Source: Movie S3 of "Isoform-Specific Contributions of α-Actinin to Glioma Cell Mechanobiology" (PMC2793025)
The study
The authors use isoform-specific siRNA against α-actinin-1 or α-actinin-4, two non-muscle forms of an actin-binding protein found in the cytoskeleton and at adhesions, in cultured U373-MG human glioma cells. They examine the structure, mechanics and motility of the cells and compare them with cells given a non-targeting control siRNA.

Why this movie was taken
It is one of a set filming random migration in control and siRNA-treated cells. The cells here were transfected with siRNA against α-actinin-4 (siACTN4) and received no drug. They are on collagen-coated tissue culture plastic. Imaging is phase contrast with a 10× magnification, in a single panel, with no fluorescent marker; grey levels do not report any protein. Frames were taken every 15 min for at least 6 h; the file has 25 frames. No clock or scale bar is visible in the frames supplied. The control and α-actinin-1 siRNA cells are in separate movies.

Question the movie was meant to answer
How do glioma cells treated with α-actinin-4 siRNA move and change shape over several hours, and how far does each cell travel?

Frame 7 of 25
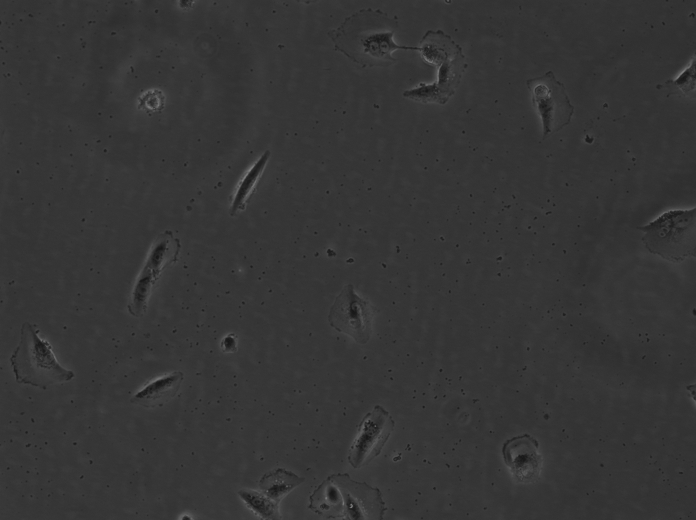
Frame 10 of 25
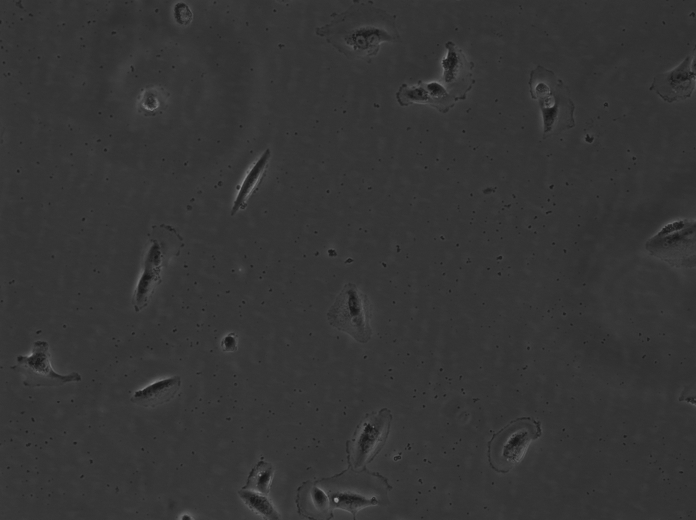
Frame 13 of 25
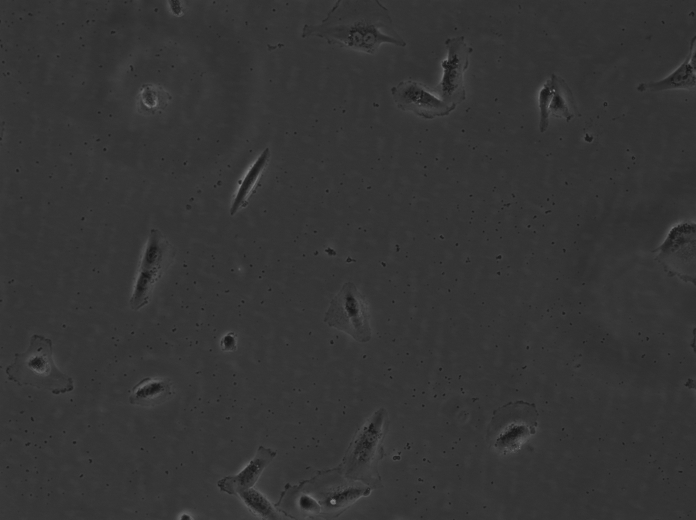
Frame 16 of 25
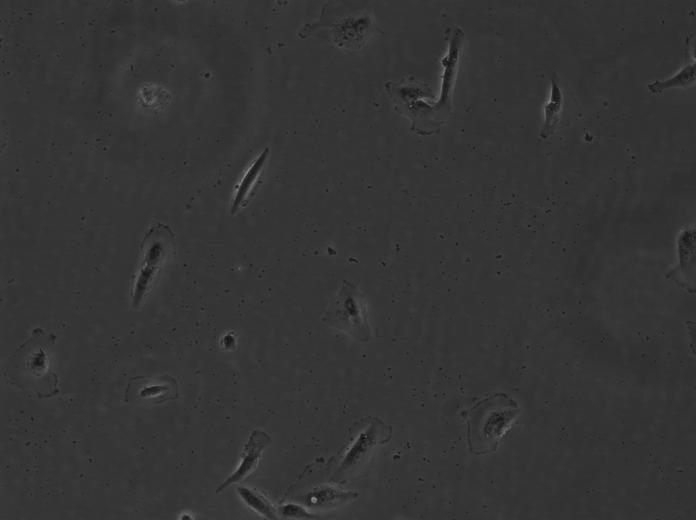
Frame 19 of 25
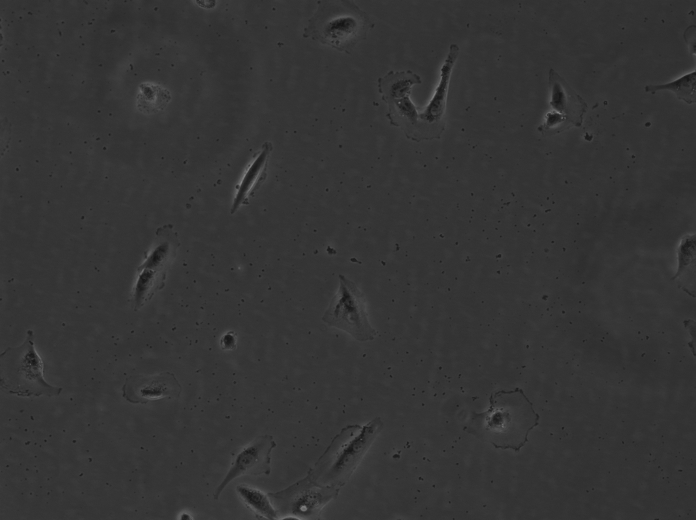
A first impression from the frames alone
Repeated switching between spread and compact states, nearly frame by frame. Seen: this contact-free cell is broadly spread in about frames 6, 12, 14, 16, 18-19, 21-22 and 24, and compact or narrow in about frames 8-9, 11, 13, 15, 17, 20 and 23. The notes describe individual collapses and reversals but not this near-alternation. Inference: spread area may behave as a relaxation oscillator, with spreading raising tension until adhesions fail, followed by collapse and re-spreading. Weak actin crosslinking could favour this, but the movie cannot attribute it to knockdown. The apparent period of about 30-45 min is close to twice the sampling interval, so the true cycle may be faster and aliased.

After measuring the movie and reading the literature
No clear shape cycle; faint edges misled
A glioma cell that seemed to alternate between spread and compact shapes really does change size, but irregularly: 5 of the 8 frames read as compact are larger than its average, with an edge harder to see, and one control cell shows a similar overall range of sizes.

What could not be tested comes first. Cause, adhesion failure, tension and any effect of ACTN4 loss are untested: there is one traced cell per condition, no marker, and 15 min sampling.

The claim was that one isolated siACTN4 glioma cell alternates between spread and compact states almost every frame, as a relaxation oscillator might. Enlarged, the cell is restless. It throws out fans, loses them and changes side, and at frame 20 draws in to a bright, compact body before spreading again.

I traced it in 25 of 25 frames. Area varies by 22% (CV), far above about 3% simulated tracing jitter. Yet 5 of 8 frames called compact exceed the cell's mean area and 3 of 9 called spread fall below it; at 11 called switches, area moves the called way 6 times. Against me, only 3 of 8 compact frames exceed the frame 6-25 median, three are small on any cut-off, and the group means differ in the claimed direction (2188 vs 1988 px), though not significantly (p=0.48).

Edge visibility separates the two lists better. On frames shrunk to the first reader's size, 77% of the outline is clearly dark in 'spread' frames and 56% in 'compact' ones (p=0.001). This holds after removing area, while area carries nothing after removing darkness. That visibility misled the reader is inference; so is reading dark margins as ruffled. Focus does not explain it.

Area shows no period (best peak p=0.8; 16 turning points, 15.3 expected). A regular 2-4 frame rhythm carrying 70% of the variance would be found with 78-100% power, one carrying half with only 46-86%. A weak or aliased cycle remains possible.

One control cell has equal CV (0.221 vs 0.222) and no period. Its frame 23 may have an invisible margin; without it, its mean step is 13.8% against 20.2% here. So a modest knockdown effect is open, not refuted. By eye, 3 of 3 other movies contain cells remodelling irregularly.

The paper uses the movie for mean speed. None of its figures that I opened, including S2, S3 and S7, plots area over time. Nearest known work is PMC3914813: lamellipodia repeatedly appear and collapse, regularly or irregularly. Oscillatory and random lamellipodia with relaxation-oscillator models are in PMC5436877. Nothing new remains.

Verdict: real, ordinary, irregular shape change; near-alternation is not borne out by area and is probably partly an edge-visibility artefact; oscillator unsupported.

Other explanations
(1) True 30-45 min relaxation oscillator in area. For: large reversals, a real collapse at f19-20. Against: no period, 6 of 11 switches match. A weak, jittery or aliased cycle is not excluded; power is only 46-86% at half the variance. About 0.06.
(2) Irregular shape change amplified by ACTN4 knockdown. For: steps 20.2% vs 13.8% if control f23 is dropped. Against: 20.2% vs 18.5% with it; bootstrap 95% interval of CV difference -0.07 to 0.08, treating frames as independent. One cell each, so effectively untested. About 0.1.
(3) Focus or frame artefact. Against: no link of margin darkness with debris sharpness, no duplicate frames or drift. About 0.02.
(4) A rhythm of ruffled and flat margins rather than of area. Against: margin-darkness peak p=0.38 here, p=0.18 from f1 of the control series. About 0.02.

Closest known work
Nearest: PMC3914813 (opened in passages): lamellipodia repeatedly appear and retract in all directions, irregularly or regularly, explained by an excitable, noise-triggered model; cites whole-lamellipodium cycles of about 10 min. Same: irregular appearance and collapse. Differs: a model fitted to epithelial data, no ACTN4 knockdown; 10 min cycles would alias at 15 min. Left as new here: nothing but one more irregular cell.
PMC5436877 (opened in passages): persistent, random and oscillatory lamellipodia in melanoma cells with relaxation-oscillator models, so the proposed mechanism has precedent. Differs: textured substrate, antiphase lamellipodia rather than total area.
PMC5589558 (opened in passages): shape change between 10 min frames in breast epithelial cells, altered by obscurin knockdown. Same measurement type, different protein and cells.
Abstracts only, not opened: PMC4894969 (shape volatility), PMC8942371 (Rac1/RhoA protrusion-retraction cycles).

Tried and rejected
Automatic segmentation (16 settings) failed validation against the traces (best IoU 0.70, best rho 0.59), so no multi-cell comparison. A 12.5-frame peak in dark-body area (p=0.008 from f1, p=0.18 from f6) rejected: one of six tests, not robust, not the claimed period. A second siACTN4 cell at the left edge was viewed but runs off frame and was not traced. Focus, drift and duplicated frames rejected as causes. Corrected from my first draft: frame 23 is second-, not third-largest; frames 8 and 11 are near average rather than clearly large; 'most compact frames are spread' depends on the cut-off.

